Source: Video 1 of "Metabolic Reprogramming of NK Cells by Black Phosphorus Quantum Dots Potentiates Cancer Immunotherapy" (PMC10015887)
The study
The authors coat black phosphorus quantum dots with human serum albumin (BPQDs@HSA), give them to human NK cells expanded from blood, and test what this does to the NK cells and to their action on HepG-2 human liver cancer cells.

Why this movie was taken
It is part of the tests of how NK cells interact with three-dimensional HepG-2 tumor spheroids, used as a model of solid tumors. NK cells were labelled with CellTracker Red CMTPX (red) and added to the spheroids (blue; the blue dye is not named). In these experiments NK cells were pretreated for 6 h with or without BPQDs@HSA (5 µg/mL); the file does not say which condition is shown, though pretreated is likely. Single panel, filmed on a Cytation 5 imaging reader. The printed clock runs from 0:00:00 to 11:59:59 over 49 frames, so about 15 min apart. Scale bar 200 µm.

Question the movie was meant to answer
Where are the NK cells relative to the spheroids over time, and does either change?

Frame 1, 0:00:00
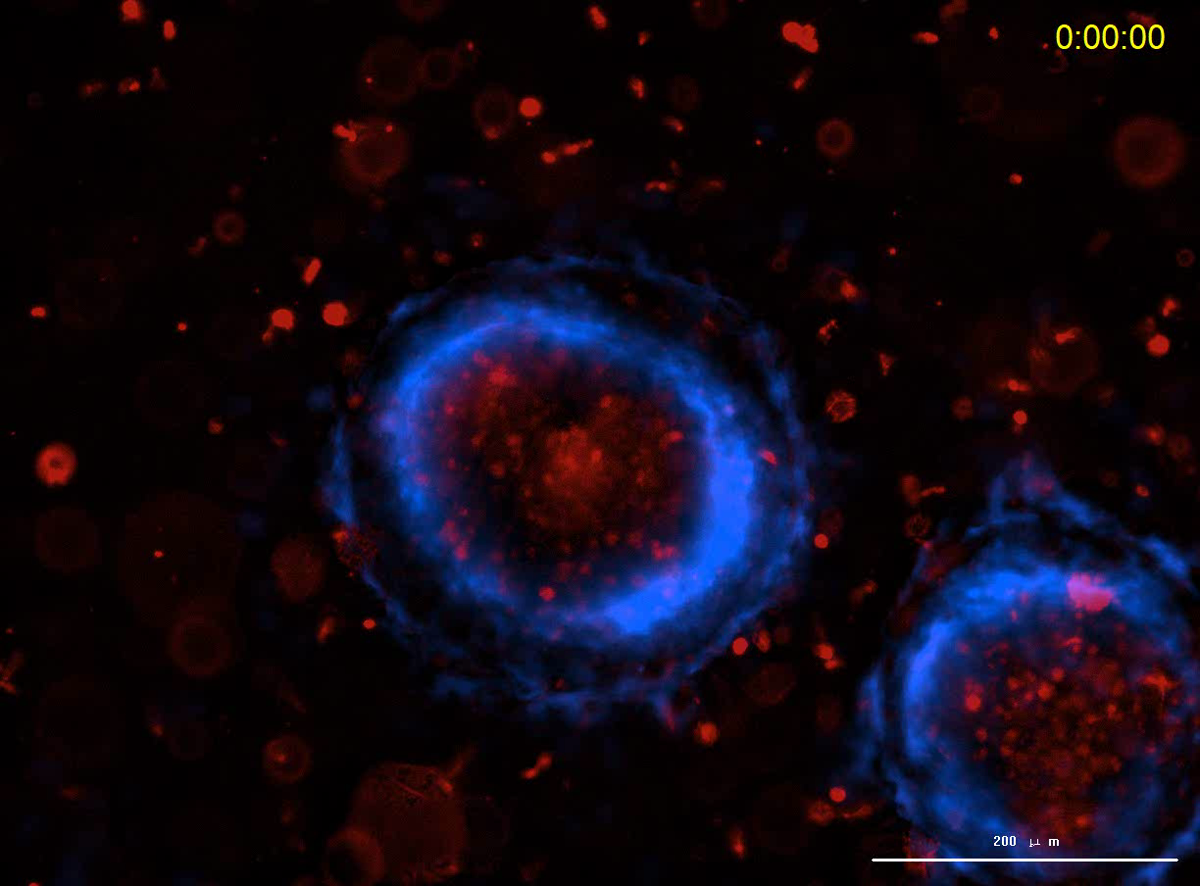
Two HepG-2 spheroids, packed balls of liver cancer cells, share the well with human NK cells that carry CellTracker Red CMTPX in their cytoplasm. NK cells kill by touch: they crawl until a target's ligands engage their activating receptors, form a synapse, and release perforin and granzymes. A spheroid makes this harder than a monolayer, because cell-cell junctions and any matrix resist entry, so motility and adhesion matter as much as killing power. The experiment asks whether NK cells, with or without BPQDs@HSA pretreatment (the file does not say which), gather at or enter the tumor mass, and whether that mass holds together.

At the start, the more completely framed spheroid is intact, about 300 µm across with its looser strands, and has a strongly labelled shell. Its weakly labelled middle may reflect poor dye penetration, so it need not be hollow or dead. Many NK cells are still scattered in the surroundings, some rounded and some elongated as if crawling; the large faint discs are probably cells out of focus, so the NK cells occupy several depths. Tracker signal already dots both spheroid interiors, touches their edges and fills a lumpy patch about 30 µm wide on the neighbour's upper shell. This could be early entry before filming, but in this flattened view cells resting above or below would look the same.

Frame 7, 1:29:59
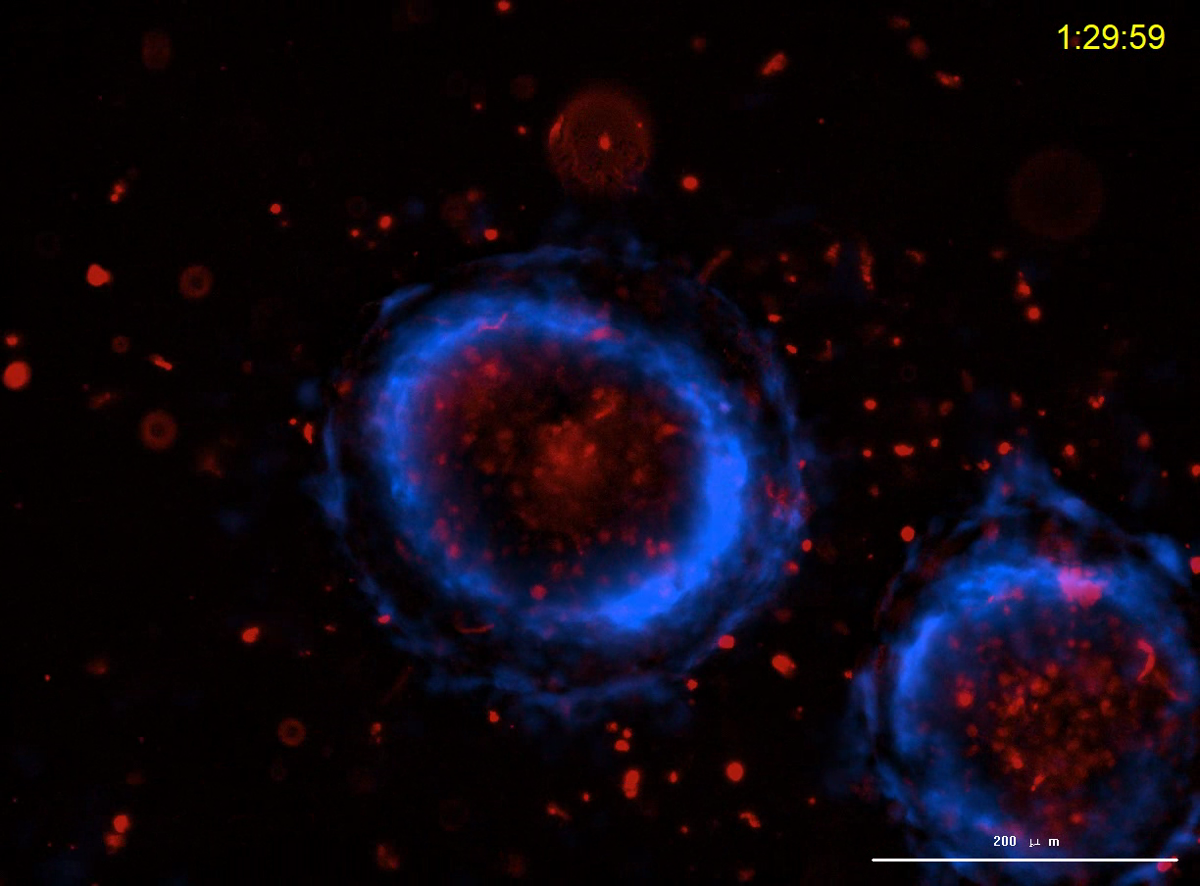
Some NK cells now seem to move over or through the tumor surface. Thin, curved NK cells, roughly 20-30 µm long, appear against the shells and interiors of both spheroids from about 30 minutes onward, in new places almost every time point. Such stretching fits actin-driven migration along or between tumor cells, though a cell moving during a focal stack could also be smeared out. Human NK cells in microwells averaged about 1.6-1.7 µm per minute (PMC4170134), or some 25 µm of path per frame gap, so individuals cannot be followed and entry cannot be proved.

The round interior spots behave differently: roughly 80-95% can be followed from 0:15 to 1:30, whereas spots in the gap do not last. Loosely resting cells are therefore an unlikely source. They may be lodged NK cells, but also tumor cells or debris that are autofluorescent or took up tracker.

Outside, the haze of out-of-focus NK cells drops sharply within the first 15 minutes, probably because many settled. The cells far from the tumors then take up new places each time, so they are moving freely, by drift or by crawling. Both shells remain intact, so contact has not yet produced visible breakdown.

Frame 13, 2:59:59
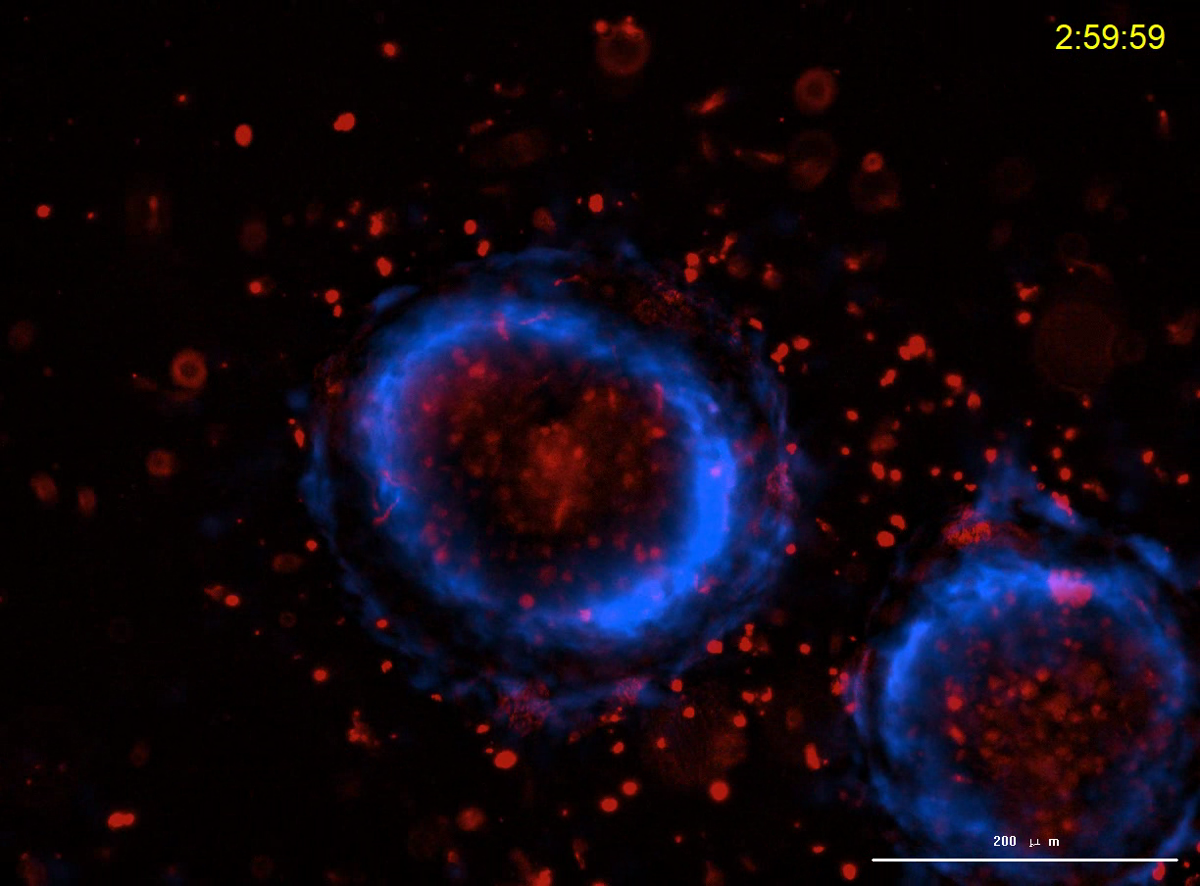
NK cells are building up around the tumor balls rather than visibly breaking into them. Within 50 µm of the tumors the density of tracker-bright objects rises about 2.5-fold between 1:00 and 3:00, while farther out it stays low. Several cells in the gap have stayed nearly in place since about 2:15. Random crawling followed by adhesion could hold them there, probably through integrins or activating receptors. Tumor chemokines could also draw them in, but settling or drifting from above would raise local numbers too.

Large bodies about 50-60 µm across, probably floating NK clumps, also pass: one overlaps the gap and the neighbour's shoulder at 2:00 and is gone by 2:15, when another lies far out. The first looks grainy over the tumor margin. Grainy tracker patches then develop at the spheroid margins, notably on that same shoulder from 2:15. Unlike the passing body they stay, so they may be NK cells left in or behind the loose outer layer, although its scattering would give light from another depth the same texture.

Thin NK cells still change position on the shells, while the interior spots largely persist. Both spheroids stay intact, so gathering precedes any visible structural damage.

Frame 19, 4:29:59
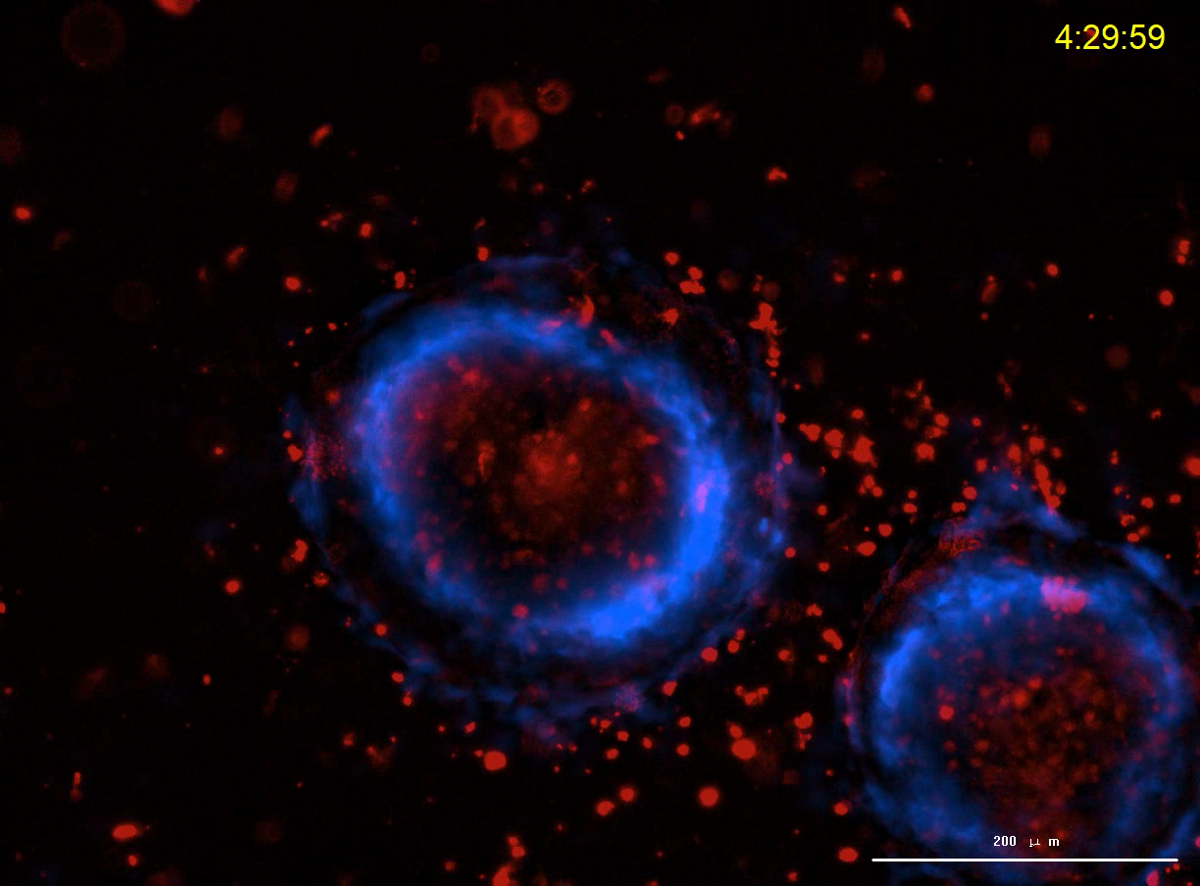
NK cells are now gathering into groups in the gap between the tumor balls, most clearly at the neighbour's loose, pointed tip. A few cells there become a dense clump between about 3:45 and 4:15, which by 4:30 has thinned into an elongated string, so the group is still rearranging. NK cells also bunch beside the larger spheroid's upper margin facing the gap. Activated T cells aggregate through LFA-1 and ICAM-1 (PMC6143661); NK cells may do the same, and a shared tumor target could hold them too. The far side and top of the larger spheroid stay sparser, which argues against even settling alone; overlapping chemokine gradients could explain this, but so could fluid flow or trapping.

The far side is not untouched: from 3:15 a grainy tracker patch forms in its loose outer layer and remains. The patches on the neighbour's shoulder and shell persist, while those under the larger spheroid fade. Patches that stay put for an hour suggest NK cells held at another depth rather than passing by. Thin NK cells still change places on the shells. A few small, rounded tumor-dye bodies remain at the larger spheroid's gap-facing edge from about 3:45, perhaps loosened cells or fragments, but both shells hold and killing is not demonstrated.

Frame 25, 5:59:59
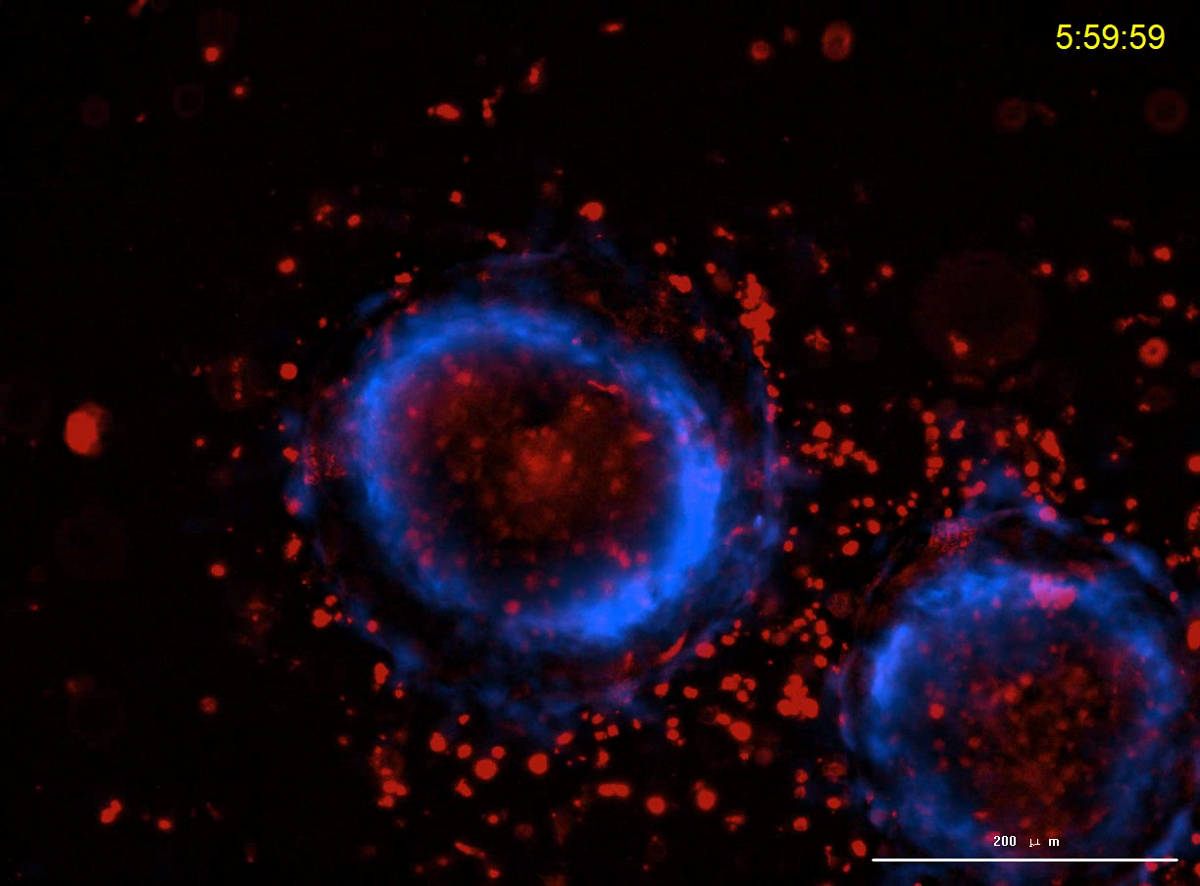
The NK cells are settling into place around the tumor balls: by now about 60% of the tracker-bright area within 50 µm of a tumor is still occupied 15 minutes later, against less than 10% farther out. Small groups also enlarge instead of dispersing. The string at the larger spheroid's upper, gap-facing margin thickens into a clump about 45 µm long, and another clump, seen from about 5:15 in the lower gap, doubles in area near the neighbour's flank by 6:00. Such persistence fits adhesion, to each other or to loose tumor material, and a slower crawl after contact, though trapping would also hold cells. More rounded NK cells now line the gap and the larger spheroid's underside, while its far side holds few apart from its grainy patch.

Some aggregates may arrive already formed: a large body, probably a floating clump, appears below the larger spheroid only at 4:45, and a grainy one over the neighbour's tip only at 5:15. Clustering therefore need not mean local recruitment.

Thin NK cells keep changing place on the shell, including several along the gap-facing wall at 5:45, so surface searching continues. The interior spots change only slowly and do not become more numerous. Neither spheroid visibly shrinks or opens.

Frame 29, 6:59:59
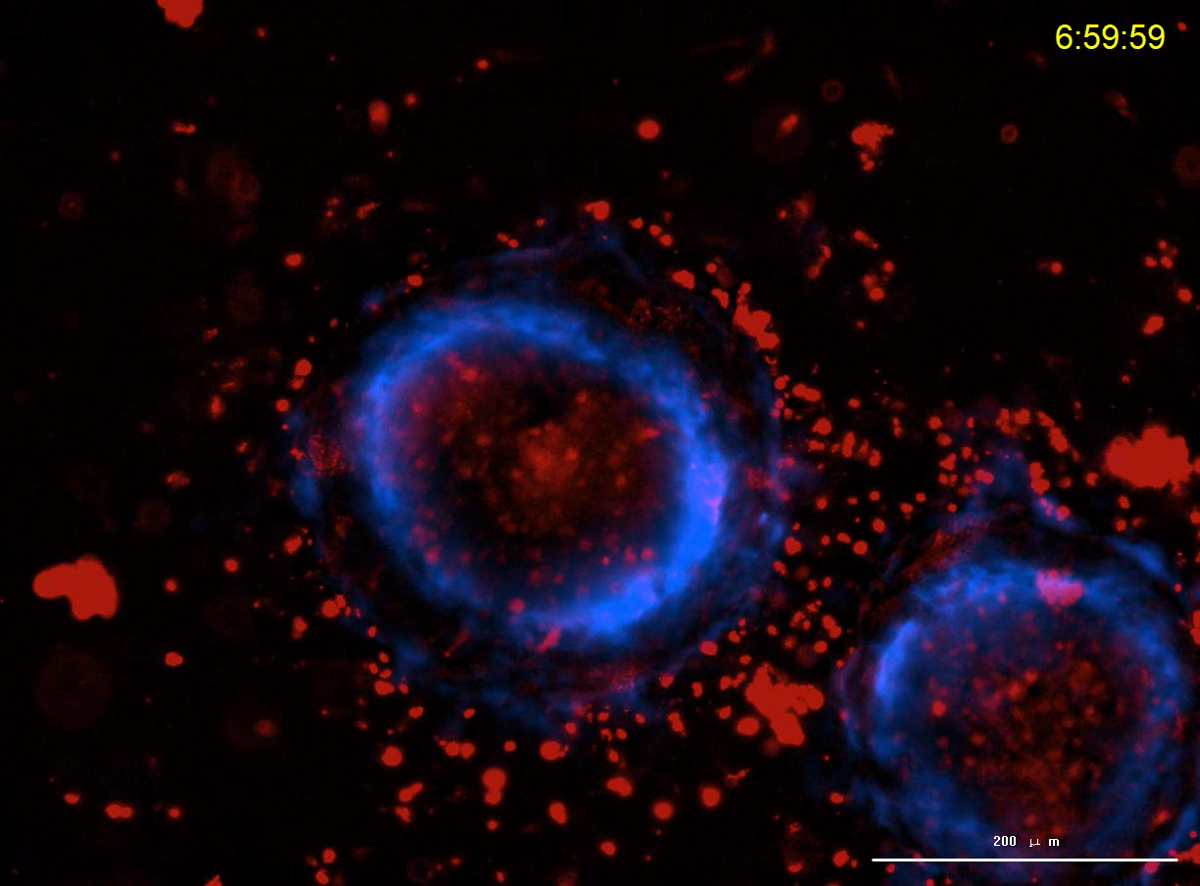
NK cells now reach the tumor balls as a large, ready-made clump as well as single cells. The clump beside the neighbour's flank jumps to about 60 by 45 µm between 6:00 and 6:15, more than three times its earlier area, probably by docking with a floating one and taking in groups beside it. It then stays there with little reshaping. Large out-of-focus bodies pass near the larger spheroid's far side at 6:45, and by 7:00 clumps about 50-60 µm long lie out on that side and beside the neighbour's tip, not joined to either tumor. Crawling or division could hardly build these in 15 minutes; drifting or settling of NK cells already stuck together, perhaps through LFA-1 and ICAM-1, fits better. Local crawling and delivered clumps therefore both feed the margin.

One passing body looks grainy where it overlaps the loose tumor margin, as the one at 2:00 did. Texture alone therefore does not show that a patch is lodged; the patches that stay for hours are better candidates.

Small NK cells still crowd the gap, and thin ones still shift on the shells. The interior spots and both shells persist, so the heavier NK load has not visibly opened either tumor.

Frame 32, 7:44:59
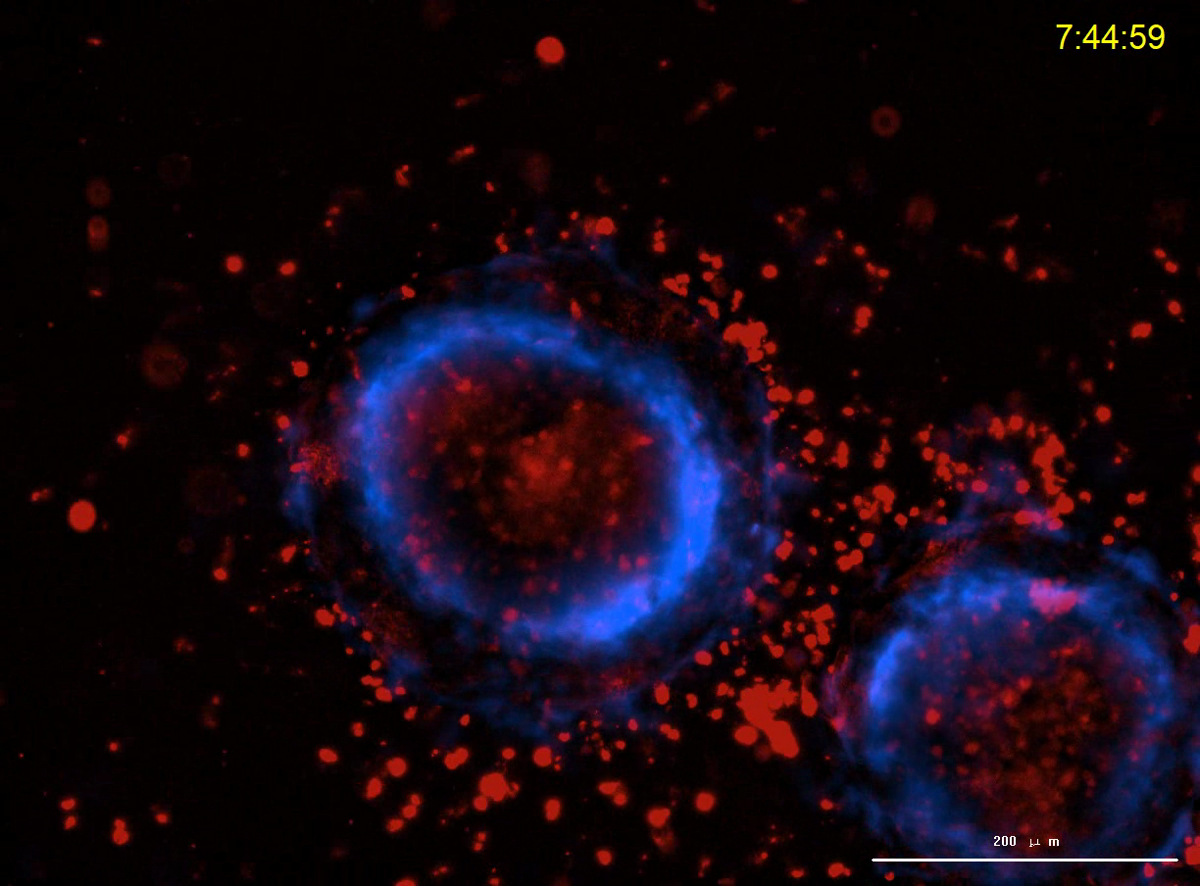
Floating NK clumps stay by the tumors only selectively. The two large clumps that lay out beyond the larger spheroid's far side and beside the neighbour's tip are gone by 7:15, so they were probably drifting past in moving medium. The clump at the neighbour's flank holds its place and nearly its size, and is probably anchored. The lumpy patch about 30 µm wide over the neighbour's upper shell also persists, but it has been there since the first frame. It is therefore not a clump caught during filming, and could lie above or within the shell or be dye-loaded tumor cells.

NK cells regroup at the neighbour's loose tip. Separate cells there at 7:15 give way by 7:30 to a clump on its outer side, which at 7:45 is a chain about 55 µm long. Neighbours crawling together or a small floating group landing could both produce this. Another small clump stays beneath the larger spheroid from 7:15.

Single thin NK cells still come and go over the shells, but most interior spots keep their places and both tumors stay intact, so outside accumulation still shows no clear invasion.

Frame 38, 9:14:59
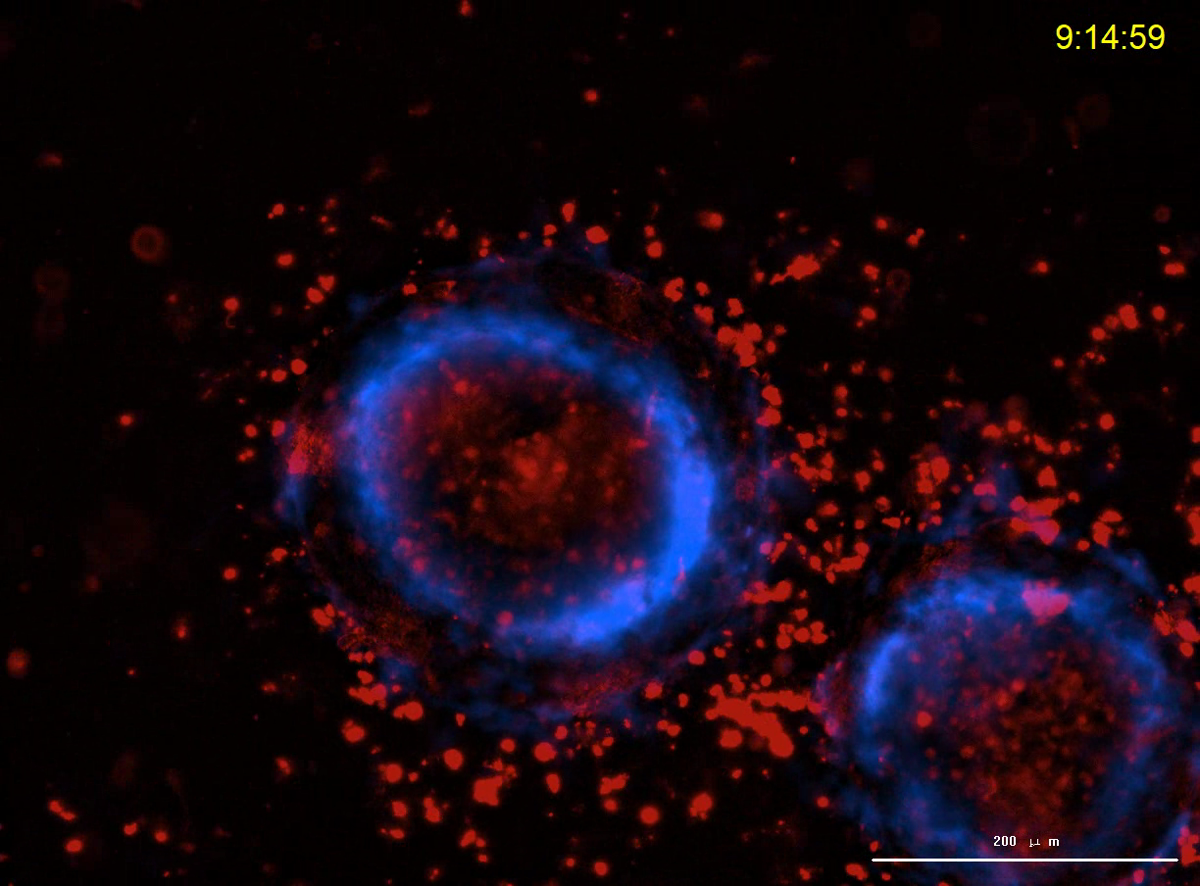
NK clusters around the tumor balls are dynamic: cells join, rearrange and separate. The chain at the neighbour's loose tip curls into a loop by 8:00, becomes an arc by 8:15, then splits into small groups and single cells by 8:30. Its bonds were therefore short-lived, probably weak NK-NK adhesion overcome by crawling, though drift or flow could also separate cells. Closer to the neighbour's shell, NK cells at the tip's base build into a lasting clump nearly three times as large by 9:15, perhaps held by tumor contact.

The flank clump thins into a diagonal string about 70 µm long by 8:30-9:00, then forms an irregular band reaching toward the neighbour at 9:15. Its cells are still mobile, even if the group is anchored. The neighbour's bulging flank opposite it carries more tracker signal than at 6:00, so NK cells may be entering or overlying that loose material. A new clump near the larger spheroid's upper, gap-facing side stays from 8:45, while large ones farther out come and go, as drifting groups would.

The lumpy shell patch and the grainy far-side patch persist, most interior spots stay in place, and both tumors stay intact.

